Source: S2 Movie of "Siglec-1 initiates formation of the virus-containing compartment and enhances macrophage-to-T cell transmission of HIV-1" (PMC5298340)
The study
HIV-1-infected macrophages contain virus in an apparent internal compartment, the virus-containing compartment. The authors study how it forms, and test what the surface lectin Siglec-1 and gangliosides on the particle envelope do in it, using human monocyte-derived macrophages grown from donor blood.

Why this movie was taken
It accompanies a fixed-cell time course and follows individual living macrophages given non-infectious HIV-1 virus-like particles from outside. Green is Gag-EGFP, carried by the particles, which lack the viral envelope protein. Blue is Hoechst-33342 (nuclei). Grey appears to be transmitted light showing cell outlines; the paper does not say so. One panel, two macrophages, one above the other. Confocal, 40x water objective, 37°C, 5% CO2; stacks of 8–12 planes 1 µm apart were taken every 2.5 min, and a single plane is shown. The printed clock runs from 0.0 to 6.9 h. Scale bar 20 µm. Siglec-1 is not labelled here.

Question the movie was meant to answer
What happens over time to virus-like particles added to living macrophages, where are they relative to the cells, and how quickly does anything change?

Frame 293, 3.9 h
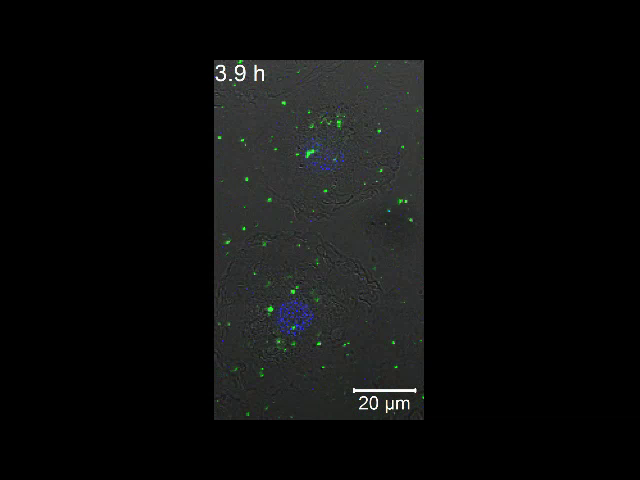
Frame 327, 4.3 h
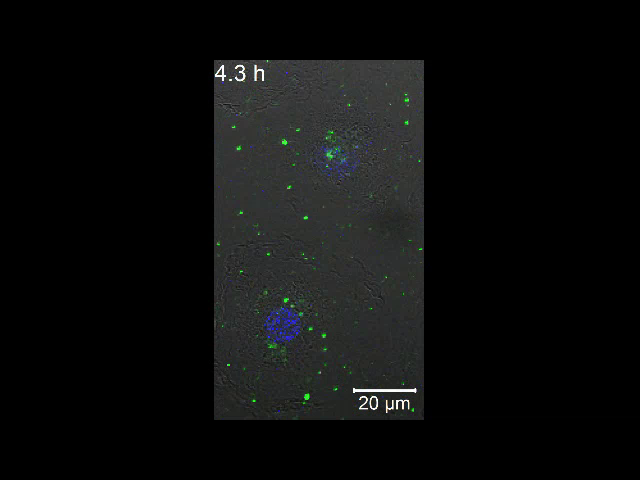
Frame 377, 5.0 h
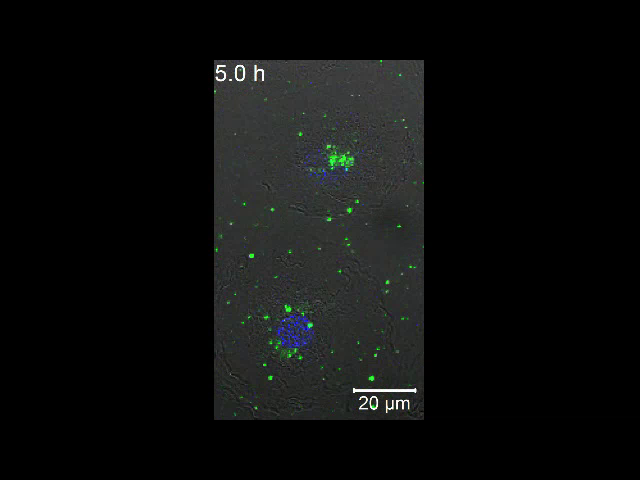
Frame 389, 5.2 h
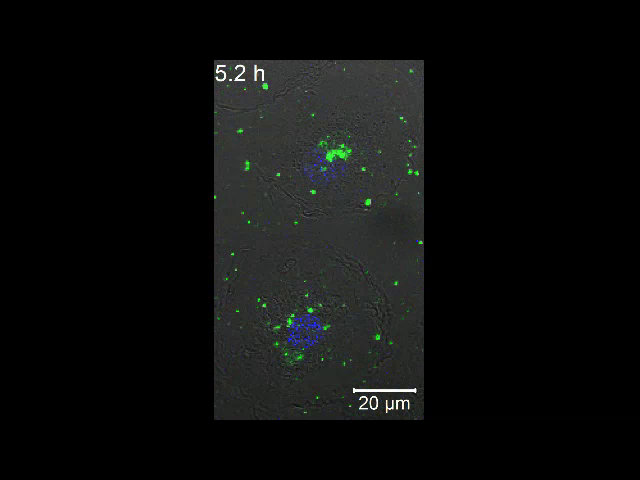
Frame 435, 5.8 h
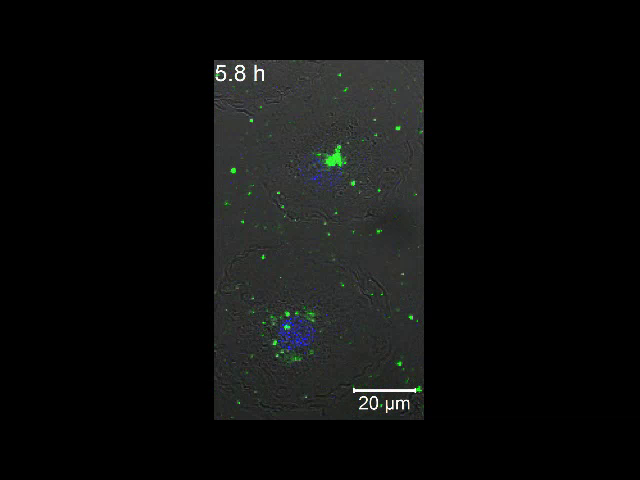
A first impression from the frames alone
The nucleus slides out from under the Gag pool, leaving the pool on the opposite, indentation side. Seen: until about 3.9 h the main pool lies on the nuclear side facing away from the indentation group. At 4.1-4.3 h it overlies the nucleus. Between about 4.3 and 4.5 h the nucleus moves roughly 4-5 µm toward the neighbouring cell while the pool stays nearly in place. By 5.0 h the pool has gathered on the former indentation side, next to granular cytoplasm. Until then the pool had followed the nucleus. Established: in monocyte-lineage cells the indentation usually faces the centrosome and Golgi. Inference: the pool may change from following the nucleus to being held at the centrosome, and this could cause the final consolidation. Nuclear rotation or tilt is the main alternative. The notes describe approach and clustering, but not the nucleus and pool moving separately.

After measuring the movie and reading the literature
Nucleus sometimes moves without its particle pool
In one macrophage taking up virus-like particles, the nucleus moved about 3.6 µm in roughly 20 minutes while the particle pool beside it stayed put, but the pool had mostly gathered before that, and across three cells particles lagged behind and followed the nucleus about equally often.

First, what could not be tested. No centrosome or microtubule is labelled, nothing was perturbed, and one plane of each stack is shown. Anchoring at the centrosome, and a tilt of the nucleus in depth, are therefore open. The test that could be run for a handover came out against it.

A macrophage given HIV-like particles draws them inwards over hours until they lie in a mass by the nucleus. The first reader saw the nucleus of the upper cell slide out from under this mass at 4.3-4.5 h, and proposed that the mass passes from following the nucleus to being held at the centrosome, causing final gathering.

The slide is real in that plane: the nucleus moved 3.6 µm, the pool 0.4 µm, and both nuclear edges moved together. It is one event in one of three cells, and steps of similar size occur at other times.

The proposed story does not hold. The pool had already moved across the nucleus, 9.3 µm against the nucleus's 6.2 µm, before the slide. The scattered Gag had already drawn in: its spread fell from 8.4-10.8 µm to 3.5-4.4 µm before the slide and to 3.0-4.0 µm after it. Bright material then doubled, so part of the late shift is new or newly in-plane Gag.

Does Gag change from following the nucleus to being left behind? Over 12 windows with larger nuclear steps in three cells, Gag lagged strongly in three, partly in three, and largely followed in six. Both testable windows after 5.4 h, in two cells, were of the following kind. The upper cell offers no later large step, so the change cannot be tested where it was proposed. In each cell Gag moved about half as far as the nucleus (slopes 0.43-0.55; the upper cell's interval includes zero).

The single-cell movie S1 gives the best case for separation: over two hours the nucleus moved 6.9 µm one way and the Gag centroid 2.4 µm nearly the other, while two Gag arms passed round the nucleus in opposite senses. In-plane rotation does not explain that.

The source's fixed cells already show surrounding, arc-shaped and one-sided arrangements, and later work names a horseshoe-shaped compartment. What remains new is small: the timing of one nuclear slide after gathering, and loose coupling in three cells. Stacks with a centrosome marker would decide the rest.

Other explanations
1. One-way handover from nucleus to centrosome (first reader): about 10%. It predicts late Gag is left behind. Against: Gag went along in the late windows that could be tested, 2 of 2 after 5.4 h (lower S2 5.50 h, 3.8 of 3.2 µm; S1 6.04 h, 2.6 of 3.0 µm), and was left behind or moved oppositely before the slide (upper S2 3.38 h, lower S2 3.08 h). The upper cell has no nuclear step of at least 3 µm after the slide, so the switch itself cannot be tested there.
2. The slide causes consolidation: under 10%. Spread had already fallen by more than half.
3. Nuclear rotation with Gag fixed to the surface. In the plane: about 10%; S1's arms turn oppositely and the upper S2 nucleus translates as a whole. Tilt or roll in depth: 15-20%, cannot be tested from one plane.
4. Late pool is different material: partly true for the shift after 4.8 h, does not remove the slide, which is tracked every 2.5 min.
5. Ordinary cell migration or polarity change moving the nucleus: compatible, not separable here.
6. Measurement artefact for the slide: under 5%.

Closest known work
Nearest opened: PMC5298340 (source; text passages and figures): same ring-to-one-side sequence in fixed cells. Left as new: the live timing of one nuclear slide relative to gathering, and partial coupling in three cells.
- PMC11925468 (passages opened): perinuclear coalescence at 2 h, 'horseshoe-like VCC' at 6 h. No nuclear tracking in the passages read.
- PMC3726685 (passages opened): live compartments in infected macrophages, in motion and fusing; states VCCs are organised along microtubules with KIF3A moving them outward. Endogenous Gag; no nucleus-relative tracking found.
- PMC3751737 (passages opened): cites microtubules as affecting VCC distribution.
- PMC4930482 (passages opened): relatively immobile perinuclear endosome cloud held by RNF26; other cell types.
- PMC9179490, PMC10959756 (search openings only): centrosome position; no particle cargo.

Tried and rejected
- My first version called the nucleus independent of the pool. The coupling test goes against this as a general claim: half the larger nuclear steps carry Gag along. Narrowed to partial coupling.
- First coupling run failed for the lower cell and S1 through missing values; repeated in a check.
- Group-to-group distance alone: has a floor of about 3 µm, so spread was measured separately.
- Lower S2 cell, block means 4.5-4.67 to 5.04-5.21 h: nucleus (down 1.9, right 6.4), Gag (down 4.4, right 3.0). My earlier 'Gag moved along' was too simple; it followed about half.
- Blue under bright green pixels as a test for a groove: noisy, no conclusion. Cross-correlation check failed on a software argument.
- Single-frame displacement as headline: replaced by block means.

